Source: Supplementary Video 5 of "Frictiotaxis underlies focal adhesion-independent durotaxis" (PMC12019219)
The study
The authors put a non-adherent subline of Walker 256 carcinosarcoma cells (rat) into narrow agarose microchannels, about 10 × 10 µm, closed by a glass coverslip coated with PLL-g-PEG to reduce friction. Agarose concentration sets wall stiffness, which can be uniform or graded along the channel. They ask whether and how cells without focal adhesions respond to substrate mechanics.

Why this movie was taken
It belongs to a control experiment on integrins. Cells in stiffness-gradient channels were filmed untreated or with integrin inhibitors (10 µg/mL β1-integrin blocking antibody plus 10 µM Cilengitide, 90 min pre-incubation), in serum-free medium. The frames are greyscale, apparently transmitted light, with no visible fluorescent marker. Two horizontal channels are stacked; probably control above and inhibitors below, but the panels are not labelled. The stiff end is not marked either. The printed clock runs from 0 to 39 min, about 1 min per distinct image. Scale bar 50 µm.

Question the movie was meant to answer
How do cells move along a channel with a stiffness gradient when integrins are blocked, compared with untreated cells?

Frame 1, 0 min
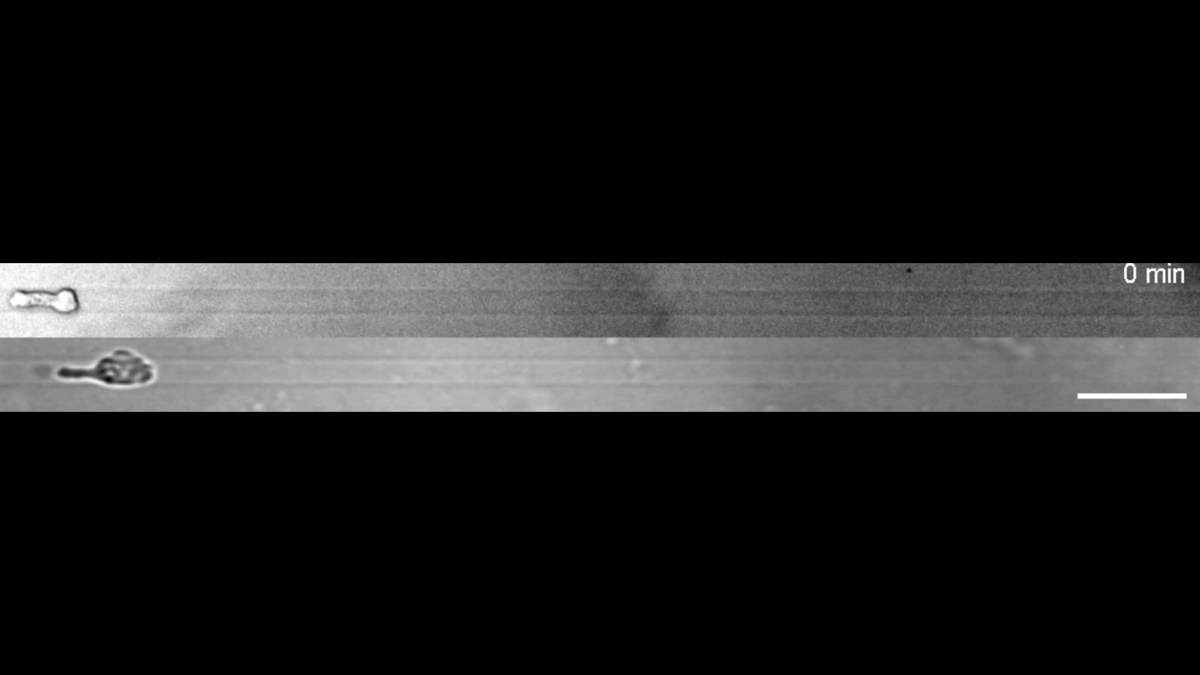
Each channel holds a single Walker carcinoma cell squeezed between soft agarose walls and passivated glass, so it must move without gripping through focal adhesions. In earlier work on these cells, myosin II contracts the actin cortex and drives it rearward, while blebs or a rounded front advance; blebbing Walker cells need ROCK and myosin II for efficient directed migration (PMC4749172). Weak, nonspecific friction between the flowing cortex and the walls is thought to turn that flow into thrust, and confinement supplies the contact. Integrins should therefore be largely dispensable, but residual integrin binding could still sense stiffness. Blocking β1 and αv integrins (the latter with Cilengitide) tests whether movement along the gradient depends on them.

Both cells already look polarised. The upper, presumably untreated cell is about 30 µm long, with a swollen end facing the long empty stretch of channel and a narrower body behind. The lower, presumably inhibitor-treated cell has a bulky, granular body on that same side and a thin trailing extension, probably a uropod-like rear. A small lobe with its own outline lies a few micrometres beyond one channel line, while the body's own edge stays at that line; the cell has probably squeezed a bleb into the gap between agarose and coverslip rather than pushed the whole wall outward. Integrin blockade has evidently not abolished this asymmetry, if the panel assignment is right. One frame cannot show movement, and the stiff end is unmarked, so direction remains open.

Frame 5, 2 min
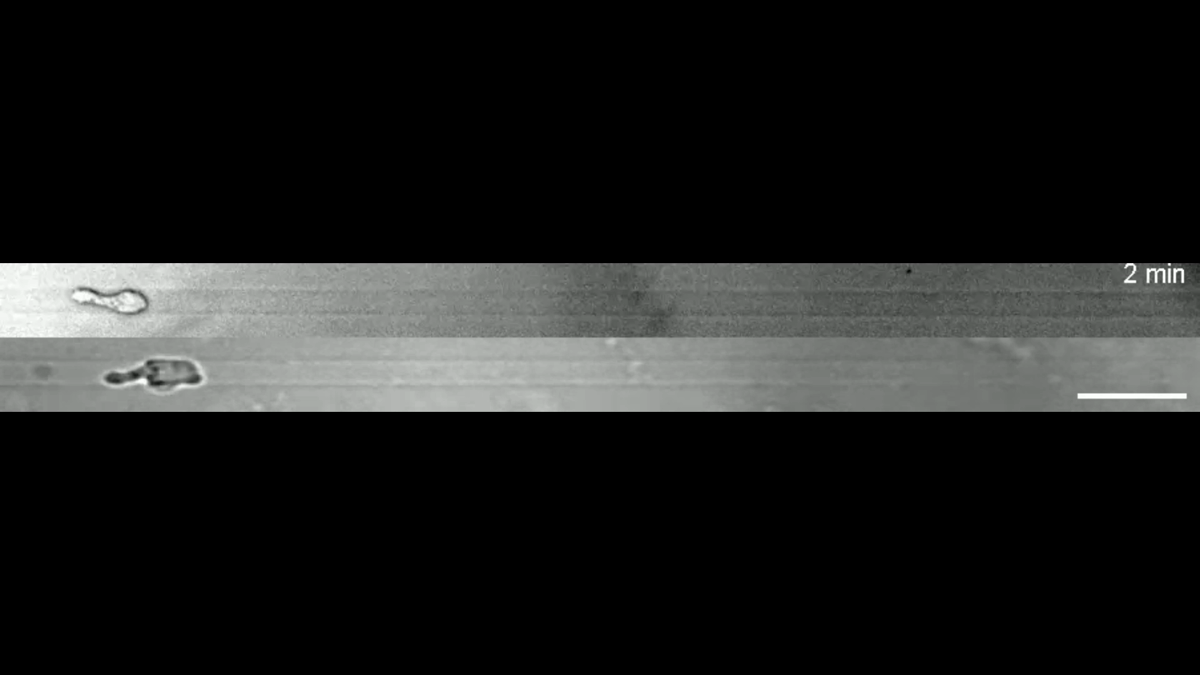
Both carcinoma cells are migrating quickly into the empty channel, so the swollen end is the true front and the thin extension in the lower cell is a trailing, uropod-like rear. The upper cell advances about 30 µm in 2 min (roughly 15 µm/min) and the lower about 22 µm (roughly 11 µm/min). In each, the rear keeps pace with the front, as expected if contraction retracts the back while the front expands. Such speeds suit friction-driven amoeboid motion; if the lower cell is the inhibited one, integrin blockade leaves the motor working. One cell per condition cannot show whether the speed difference is due to treatment.

The upper cell's front remodels as it travels: by 1 min it has narrowed and put out a pointed side protrusion reaching the opposite wall, which is gone by 2 min as the front rounds up again. This may be a transient bleb or a brief brace. The lower cell's body flattens into a blockier plug along the walls, probably increasing its frictional contact. The lobe it had beyond one wall at 0 min is gone by 1 min, and a similar thin lobe now lies beyond the opposite wall, slipping toward the cell's back by 2 min. Pressure probably pushes short-lived blebs under the agarose wherever the side cortex yields.

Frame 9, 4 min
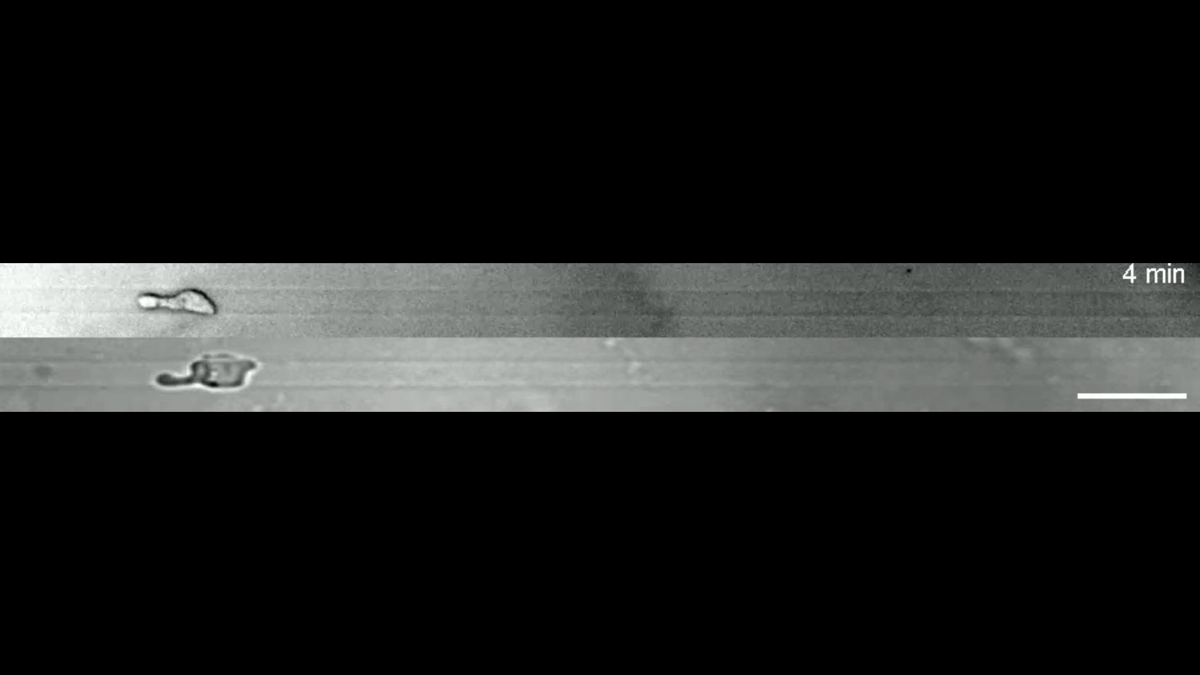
Both carcinoma cells keep migrating in the same direction without pausing, so forward expansion and rear retraction remain coupled. The upper cell covers about 31 µm in 2 min, holding its earlier pace. The lower advances about 24 µm, somewhat faster in the second minute. Each keeps nearly constant length, about 35 and 47 µm, so they translocate rather than simply stretch. Steady rear contraction with cortical flow would explain this, though neither myosin nor actin is visible here.

The fronts change shape more than the speed does. The upper cell's front leans toward one wall at 3 min, then tapers to a tip at the opposite wall. The lower cell's leading corner also switches walls, and its side lobe changes sides again, withdrawing from beyond one wall while a broad one spreads past the other at 3 min and thins to a strip by 4 min. This probably reflects local pressure-driven expansion or actin growth wherever the cortex yields. Both rears end in a knob behind a narrow neck, suggesting that the upper cell also has a uropod-like rear. Without the stiff end marked, persistence alone does not show durotaxis.

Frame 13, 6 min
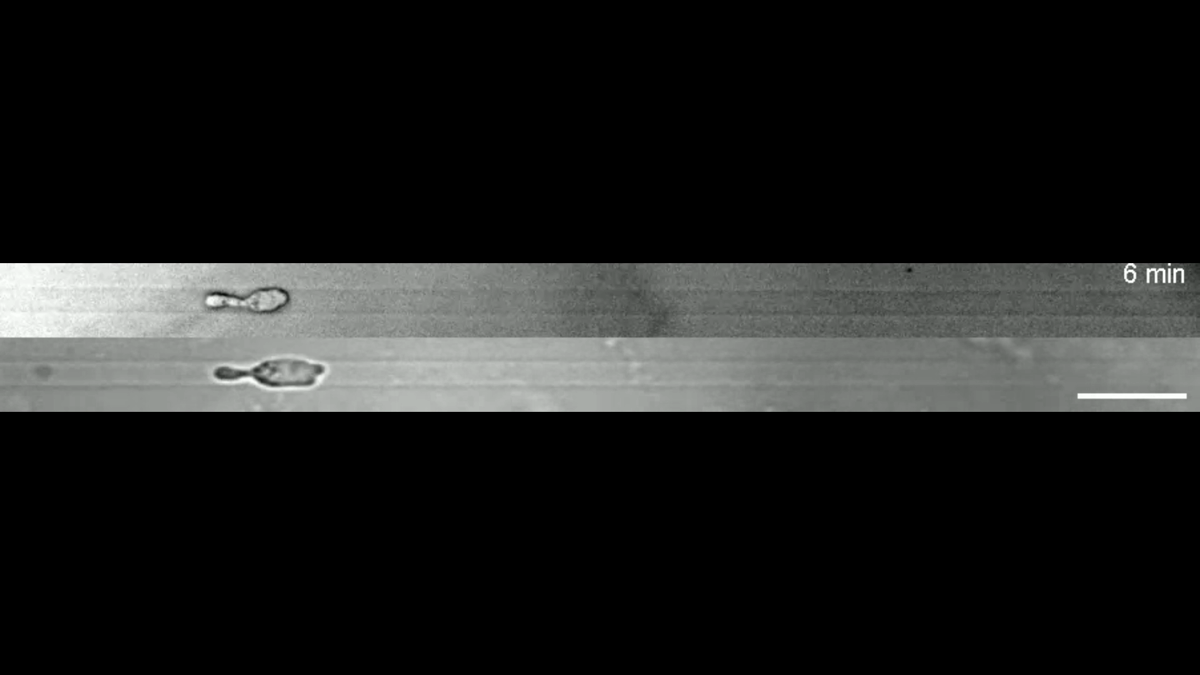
Both carcinoma cells keep migrating steadily, and the early speed gap has nearly closed. The upper cell's front advances about 33 µm in 2 min, and the lower cell's about 31 µm, up from 24 µm. If the lower cell is the inhibited one, its earlier slowness was therefore probably ordinary fluctuation, and β1/αv integrins seem unnecessary for this speed.

The lower cell's rear covers only about 27 µm, so the cell lengthens slightly, from roughly 47 to 51 µm, as its body slims. The thin strip lying beyond one wall at 4 min is gone by 5 min; it may have been a cell edge squeezed under the agarose and then withdrawn. By 6 min its tail has left the wall and trails centrally behind a tight neck, so the rear slides freely rather than staying anchored. The upper cell's neck also narrows while its front rounds up, consistent with myosin-driven constriction pushing cytoplasm forward, though passive stretching could thin the necks too.

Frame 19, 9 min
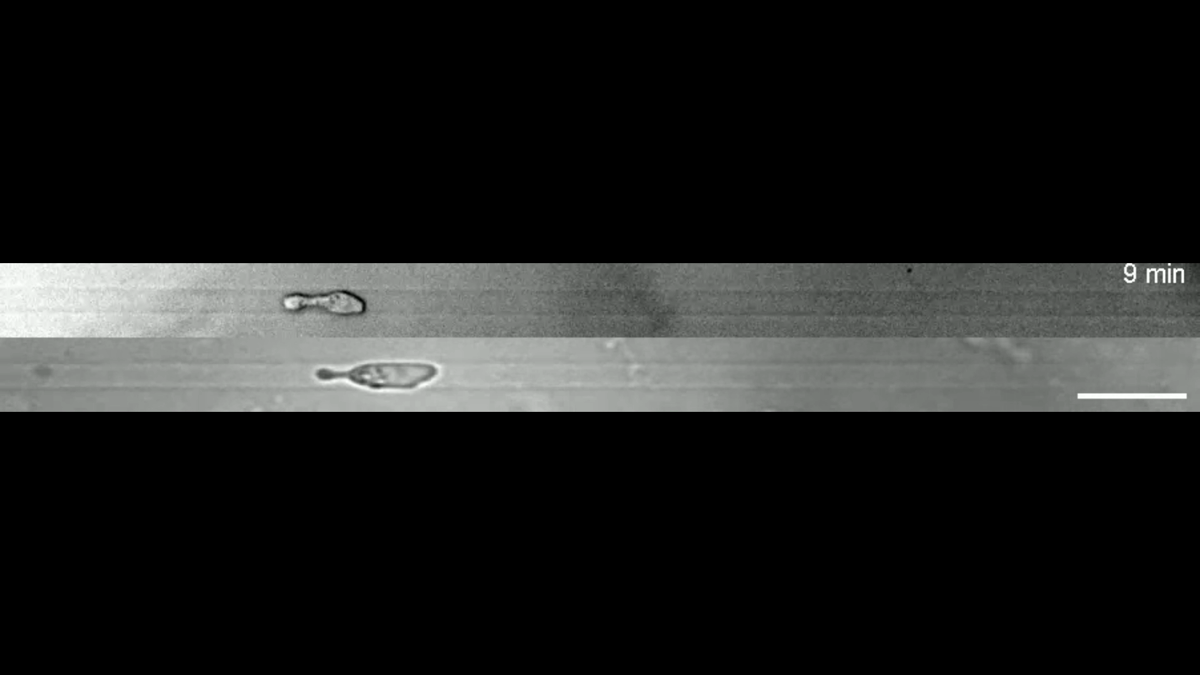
Both carcinoma cells keep migrating forward, but the presumed inhibitor-treated cell is now the faster. Its front covers about 52 µm in 3 min (17 µm/min), against about 35 µm (12 µm/min) for the upper cell. This reversal strengthens the view that the early speed gap was fluctuation, and, if the panel assignment holds, that β1/αv integrins are not needed for fast movement.

The upper cell slows to about 6 µm/min between 7 and 8 min, as its front turns blunt and lobed and the cell shortens slightly. It then surges as the front tapers again. Pressure was probably spent on sideways bulges before one forward expansion won, although both cells take a longer step in the last minute, so uneven sampling could contribute.

The lower cell's small frontal bud merges into a smooth, tapered front by 7 min, as a bleb would when the body flows into it. Granules stay near the neck while the front remains clear, and the cell lengthens to about 56 µm because its rear lags slightly.

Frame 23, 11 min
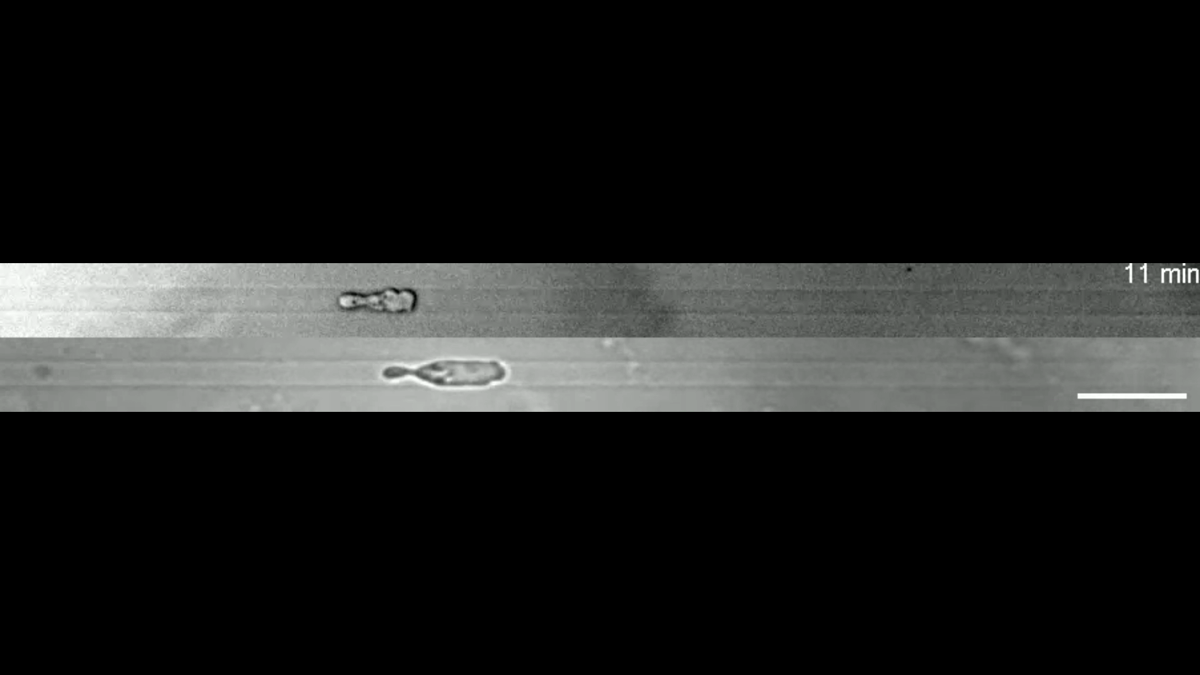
Both carcinoma cells keep migrating with front and rear coupled, but the upper, presumably untreated cell slows again while the presumed inhibitor-treated cell holds its pace. The upper cell's front advances about 14 µm in the first minute and 10 µm in the second. It first flattens into a square plug across the channel, then breaks into lobes separated by a notch. This is its second slowdown with a lobed front, which supports the idea that pressure is being spent on sideways bulges, perhaps blebs, or that a local cortical constriction is throttling forward flow.

The lower cell also squares off at 10 min yet still covers about 31 µm in 2 min, so bluntness alone does not slow a cell. Its rear now matches its front, keeping length near 57 µm and ending the earlier lag. Its granules stay by the neck, which moves with the body, as expected from sustained rear contraction. If the panel assignment holds, β1/αv blockade spares this front–rear coordination.

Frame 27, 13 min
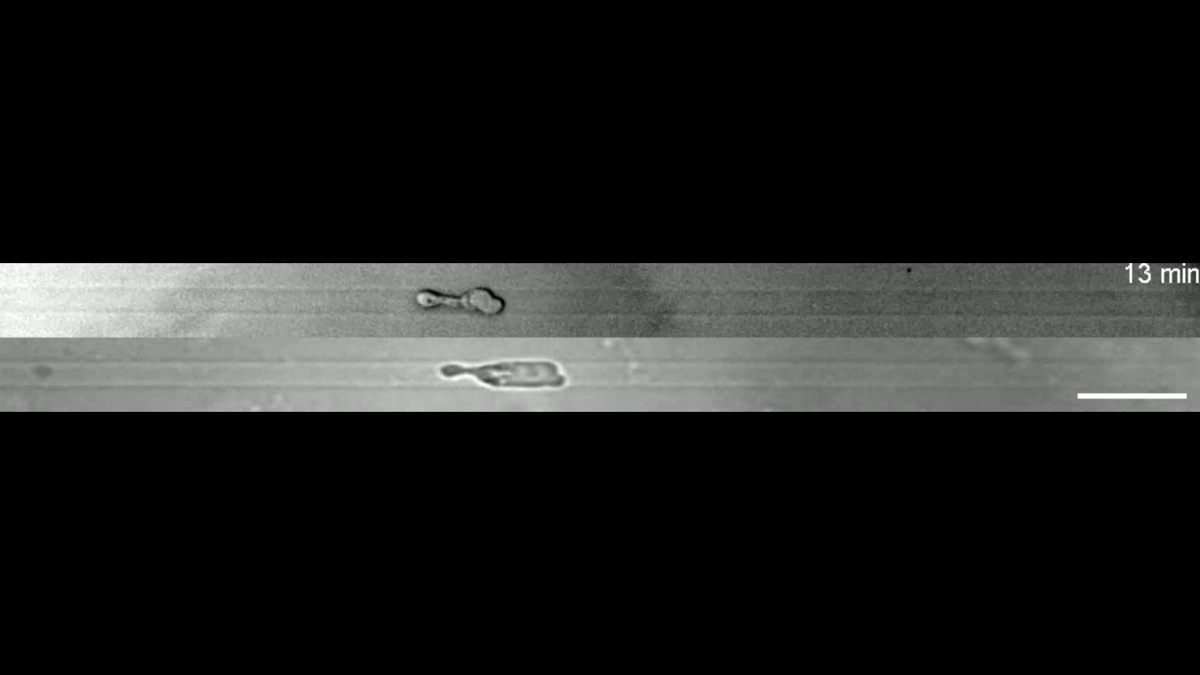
The upper, presumably untreated carcinoma cell escapes its slowdown and becomes the faster of the two, its front advancing about 40 µm in 2 min (20 µm/min) against 28 µm for the presumed inhibitor-treated cell. Its lobes merge into one tapered front at 12 min, consistent with expansion refocusing along the channel. By 13 min the front is lobed again, yet the cell loses little speed, so my link between lobing and slowing looks weaker.

Its rear follows by about 36 µm, and the cell stretches from roughly 36 to 40 µm as the neck lengthens and thins. A dark granule stays inside the rear knob as it is carried forward, suggesting a coherent uropod pulled or pushed along rather than emptied into the body.

The lower cell slows from about 16 to 11 µm/min as its leading corner switches walls, but its length stays near 58 µm. The repeated exchange of lead supports fluctuation over a fixed integrin effect.

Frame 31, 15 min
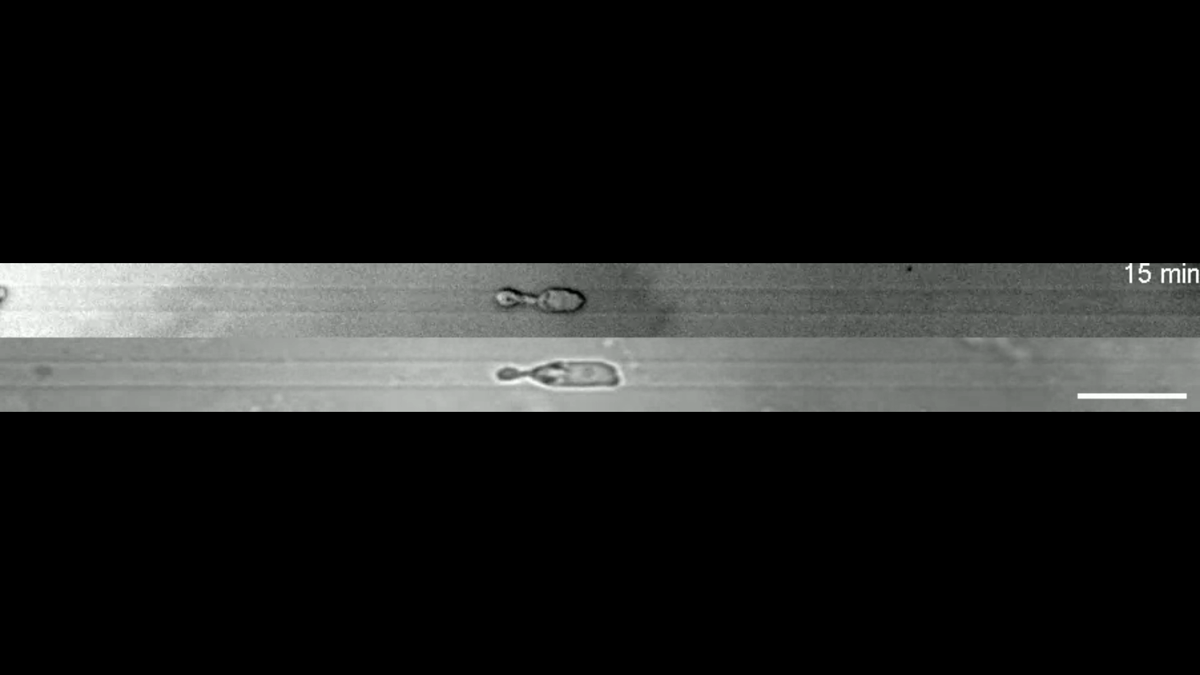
Both carcinoma cells keep front and rear coupled, and the upper, presumably untreated cell stays faster, advancing about 37 µm in 2 min against 25 µm for the presumed inhibitor-treated cell. The upper cell holds 18–19 µm/min while its front goes from lobed to tapered to a smooth oval. Speed that steady across such different front shapes suggests sustained rearward cortical flow along the sides sets the pace, though flow itself is not visible. Its granule again travels inside the rear knob.

The lower cell shows a small stretch-and-recoil cycle: its front tapers and outpaces the rear, lengthening it from about 57 to 60 µm, then the rear catches up at about 14 µm/min as the front turns blunt. Myosin contraction or elastic recoil could drive this catch-up; either way, the rear detaches readily.

The edge of what is probably a second cell appears behind the upper cell, its direction not yet established.

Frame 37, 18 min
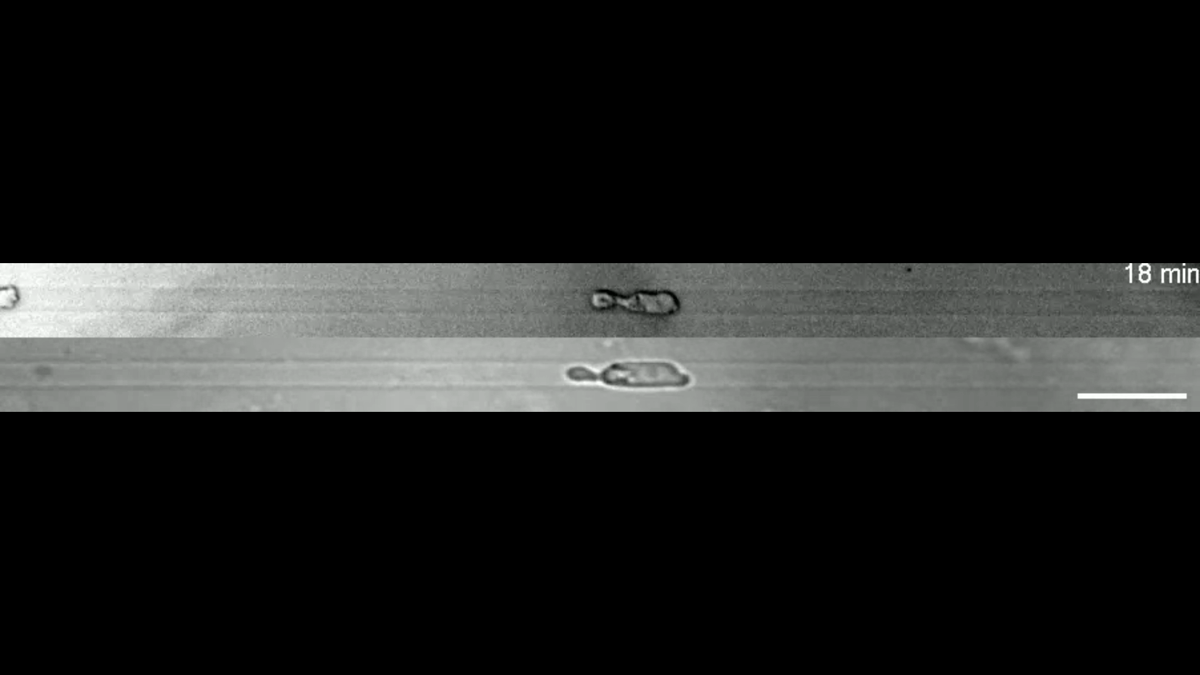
Both carcinoma cells keep moving forward, and in the upper, presumably untreated cell the rear is now the steadier end. The rear knob advances about 14–15 µm/min throughout, while the front slows from about 16 to 12 µm/min at 17 min, swells into a wide, notched lobe and shortens the cell slightly. By 18 min the front has elongated and recovered its speed. Steady rear drive, probably myosin-based, would push cytoplasm into a front that bulges sideways before extending; this revives a modest link between lobing and slowing.

The presumed inhibitor-treated cell slows from about 14 to 9 µm/min, yet both ends slow together and length stays near 57 µm. Its neck shortens as the body's back rounds up, so thrust has probably weakened without the rear becoming stuck. It has been slower since 11 min, but the 18-min averages remain similar (about 15 versus 14 µm/min).

The second cell's edge advances only about 5 µm in the same direction and turns lobed, which could be protrusion alone.

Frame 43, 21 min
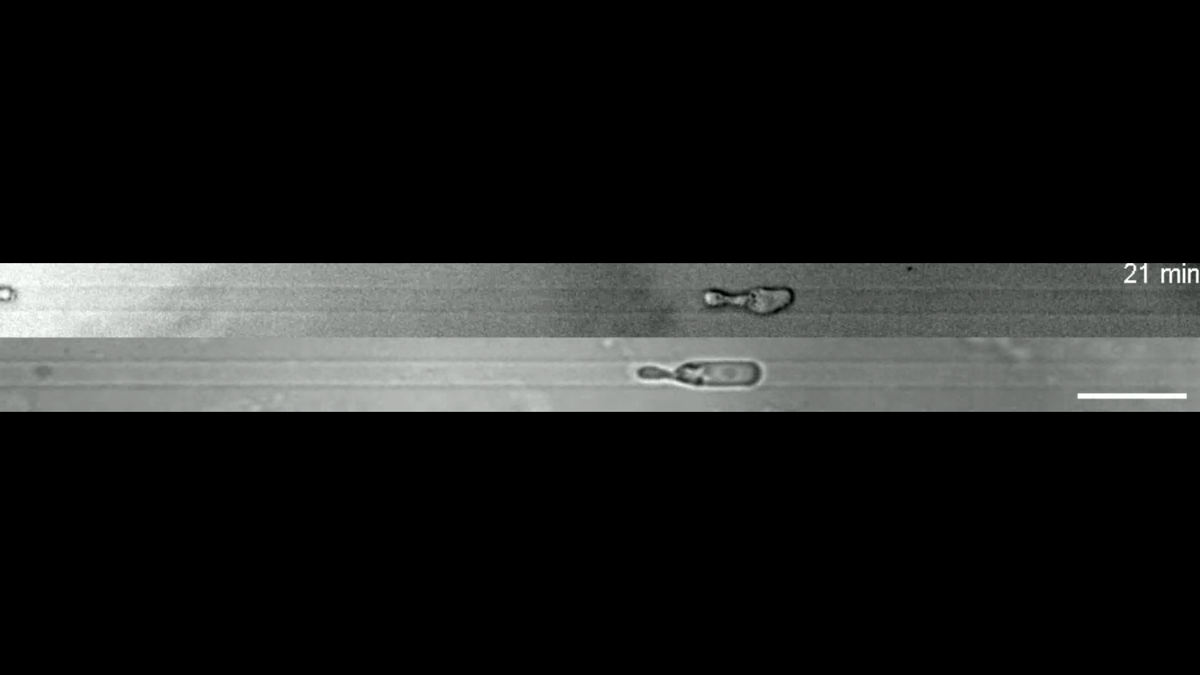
Both carcinoma cells keep migrating, but the upper, presumably untreated cell widens its lead: its front covers about 53 µm in 3 min, against 33 µm for the presumed inhibitor-treated cell. The upper cell holds 17–18 µm/min while its front slants to one wall, tapers and rounds up again. Its neck stretches briefly before the rear accelerates from about 15 to 19 µm/min, consistent with myosin-driven or elastic recoil of the rear.

The lower cell's front slows from about 13 to 9 µm/min as its pointed corner fills out into a smooth plug, while the rear holds 10–12 µm/min. Its rear thus still detaches readily, but forward expansion weakens. Having lagged since 11 min, it makes pure fluctuation less convincing; cell size, local stiffness or a modest inhibitor effect could contribute.

The second cell's lobes spread into a star, then withdraw by 21 min, supporting blebbing or protrusion without migration.

